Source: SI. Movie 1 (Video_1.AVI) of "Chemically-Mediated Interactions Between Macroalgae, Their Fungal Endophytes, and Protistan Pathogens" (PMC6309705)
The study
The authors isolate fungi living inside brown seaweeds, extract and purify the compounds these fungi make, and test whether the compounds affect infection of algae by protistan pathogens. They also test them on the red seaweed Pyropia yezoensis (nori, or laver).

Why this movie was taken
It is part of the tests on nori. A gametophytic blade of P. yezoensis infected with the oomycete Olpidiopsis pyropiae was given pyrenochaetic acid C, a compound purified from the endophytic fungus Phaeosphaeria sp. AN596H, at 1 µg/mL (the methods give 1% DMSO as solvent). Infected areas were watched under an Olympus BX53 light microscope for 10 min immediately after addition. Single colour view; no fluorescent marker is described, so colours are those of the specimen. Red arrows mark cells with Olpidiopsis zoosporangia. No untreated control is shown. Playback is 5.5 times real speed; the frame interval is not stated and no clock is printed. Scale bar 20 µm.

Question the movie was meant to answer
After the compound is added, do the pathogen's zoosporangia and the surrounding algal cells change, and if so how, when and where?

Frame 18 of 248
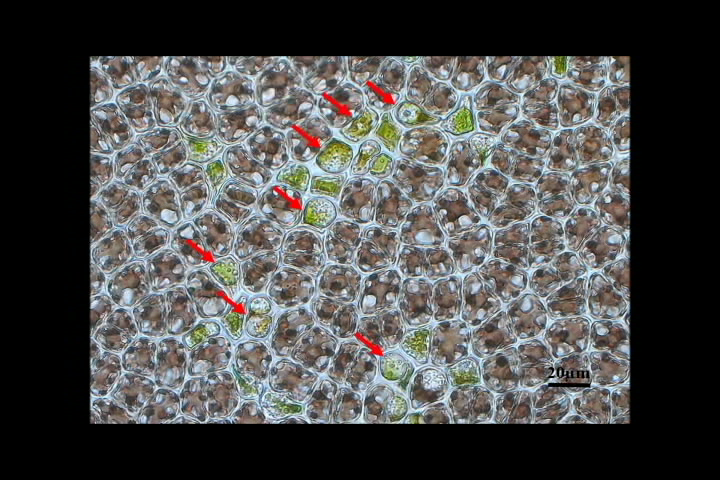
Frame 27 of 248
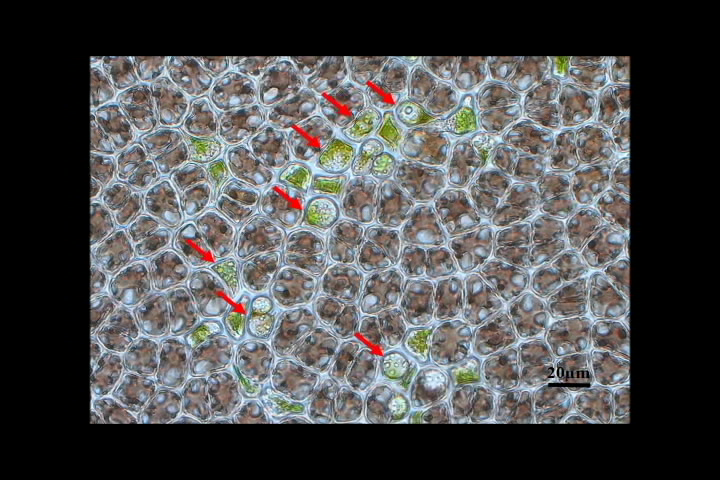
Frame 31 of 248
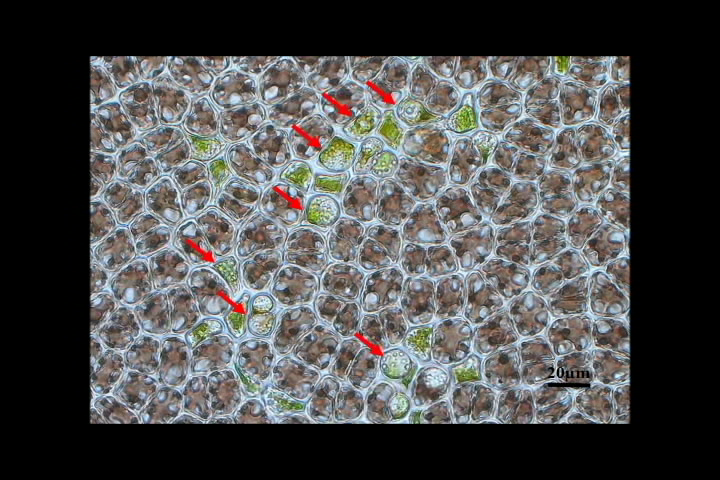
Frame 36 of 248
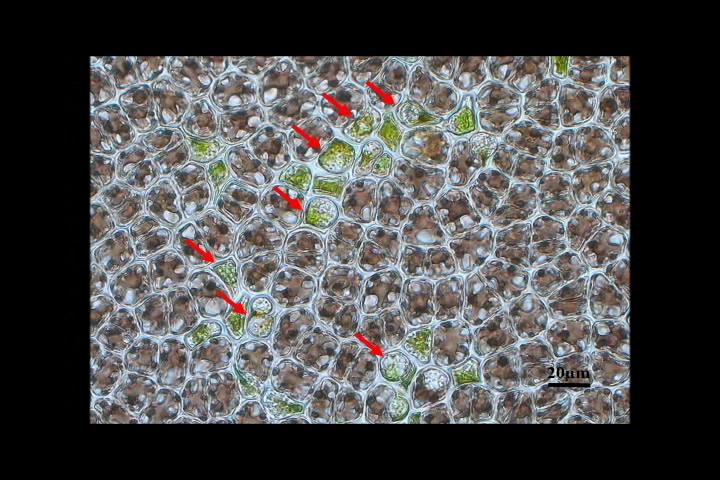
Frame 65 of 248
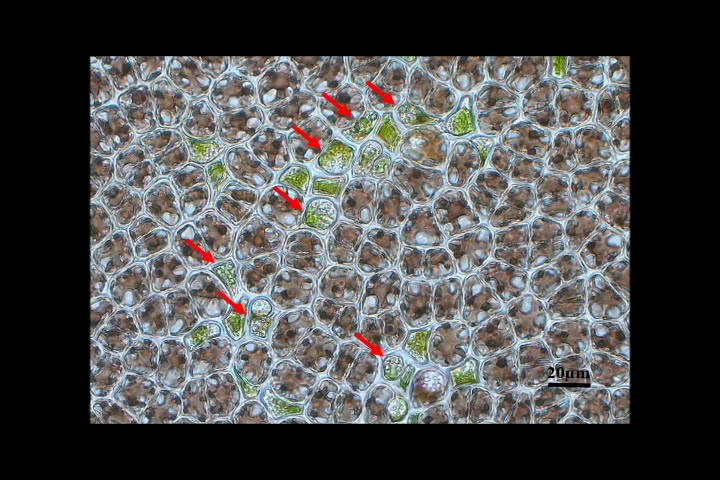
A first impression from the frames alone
Sporangia fail in two steps: vesicles give way to coarse granules, then the body shrinks after a delay that varies from body to body. Several bodies swell or stay broad after their clear vesicles are replaced by coarse granules, and shrink only later. The lag is about 5 frames in the lowest sporangium, 13 below the upper cluster and 18 in the largest. In the body below the lowest it runs from about 139 to 195-198, with a partial narrowing near 152. Nearby intact host cells do not change in step. Inference: internal vacuole membranes fail first, and the plasma membrane or a parasite wall holds turgor for a variable time. A surfactant-like lysis of the outer membrane would be expected to collapse bodies at once, so the lag constrains the mode of action. The background predicts a change but not this order.

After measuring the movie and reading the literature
Most parasite bodies turn grainy, then collapse
In one blade of infected nori given a fungal compound, 7 of 9 parasite bodies checked turned grainy while still broad and shrank about 4-18 frames later, but with no solvent control the compound cannot be named as the cause.

The cause and the mechanism cannot be tested here: there is no solvent-only or untreated movie and no membrane dye. What follows is one blade in one movie.

Olpidiopsis lives inside nori cells. The source paper says its sporangia collapse soon after pyrenochaetic acid C is added. The claim to check was that collapse has two steps: an internal change, then shrinkage after a variable delay.

Seen: 7 of 9 bodies do this, at 5 of the 7 arrowed sites and in one unarrowed body. The largest is clearest: it turns grainy at frame 139, bulges, and shrinks at 157-158. Lags run from about 4 to 18 frames. Two arrowed bodies do not fit. One shows no granulation break before its outline changes; another narrows near 22-24 with its vesicles still visible.

Because any two change-points have an order, I measured area separately. In the six bodies with usable contours, area just before collapse was within -6 to +15% of its earlier value, and afterwards 10-27% lower. That supports the order. Swelling after granulation, however, is clear in only two of six. In the body below the lowest the contour fails; images and kymographs show two bouts, 139-152 and 181-198, rather than the single long lag proposed. The body below the upper cluster shrinks gradually.

Artefacts were checked. Focus dips at frames 19-31, which blurs onset in early bodies, but the late events fall in steady footage. Among 542 host-tissue discs, 1.7% reach a score of 0.35 in frames 45-228.

Inferred: the surface keeps its volume for a time after the interior fails. Which membrane fails first is open. The lag disfavours instant outer-membrane lysis but not slow damage. A host cell also fails, its clear space growing before sudden collapse at 232-233, so stress may not be confined to the parasite.

The nearest known result is granulation before bursting in oomycete zoospores given macrotetrolides; swelling before contraction is known in pyroptosis. What is left as new is the order and the stagger in Olpidiopsis inside its host. The source passages, Figure 6 and supplement page 9 report only collapse.

A trend of longer lags in later bodies looked strong at first (0.87) but falls to 0.65, p 0.11, under a stricter count; I do not rely on it.

The deciding experiment is an impermeant dye plus a vacuole dye in compound, 1% DMSO and untreated blades. Dye entry at granulation would place outer-membrane failure first; entry only at shrinkage would support two stages.

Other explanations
1. Vacuole membranes fail first, plasma membrane later (first reader), about 20%. For: vesicles vanish before collapse in the lowest body. Against: the fifth arrowed body keeps its vesicles after narrowing; the lowest enlarges while vesicles are clear, both through focus change. No membrane marker.
2. Zoospore cleavage with turgor loss, about 10%. For: sporangia can granulate as they mature (general knowledge, unchecked). Against: I saw no discharge or swimming spores; end state is shrunken remnants.
3. Solvent, osmotic or mounting stress as cause, about 25%; compatible with any sequence. For: a host cell also fails, with a clear space growing over 160-231 and collapse with a pink patch at 232-233. Against: onsets staggered over about 150 frames; most host cells persist.
4. Focus or compression artefact: under 5% for the largest (139/157); about 30% for exact onset in the lowest and upper bodies, near the focus dip.
5. Surfactant-like damage: the lag disfavours instant outer-membrane lysis but does not exclude slow or low-dose damage.
(Rivals 1-2 concern sequence, 3 cause; they can overlap.)

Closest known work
PMC5114239 (opened, passages), nearest: Plasmopara viticola zoospores treated with macrotetrolides halt, granulate rapidly, then burst. Same: granulation before rupture in an oomycete under a natural product. Different: free zoospores, other compounds. Left as new: the order, with a lag per body, in Olpidiopsis inside nori cells.
PMC6294780 (opened, passages): macrophages in pyroptosis swell by up to 50%, rupture, contract. Same: volume held or raised before sudden loss. Different: animal cells, gasdermin, dyes.
PMC6309705 (source, opened): collapse only.
PMC6274219 (abstract only): membrane damage and leakage in Peronophythora litchii; no live sequence in the abstract.
Olpidiopsis searches found nothing closer; coverage is limited to the open search tool.

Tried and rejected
Came out against the reading: 2 of 9 bodies lack the granulation step; swelling in only 2 of 6 usable contours; the onset-lag trend weakened from 0.87 to 0.65 when one event per body was used with the alternative timing; lag showed no clear relation to approximate body size (0.28, p 0.59, six events).
Methods discarded: line-profile widths locked onto neighbouring walls; raw texture contrast followed focus; contours of the body below the lowest drifted. A tissue-wide count of pale host spaces showed no clear trend. My earlier statement that every scored body follows the order left out two arrowed bodies and is withdrawn. Lags cannot be given in seconds: frame rate is not known.

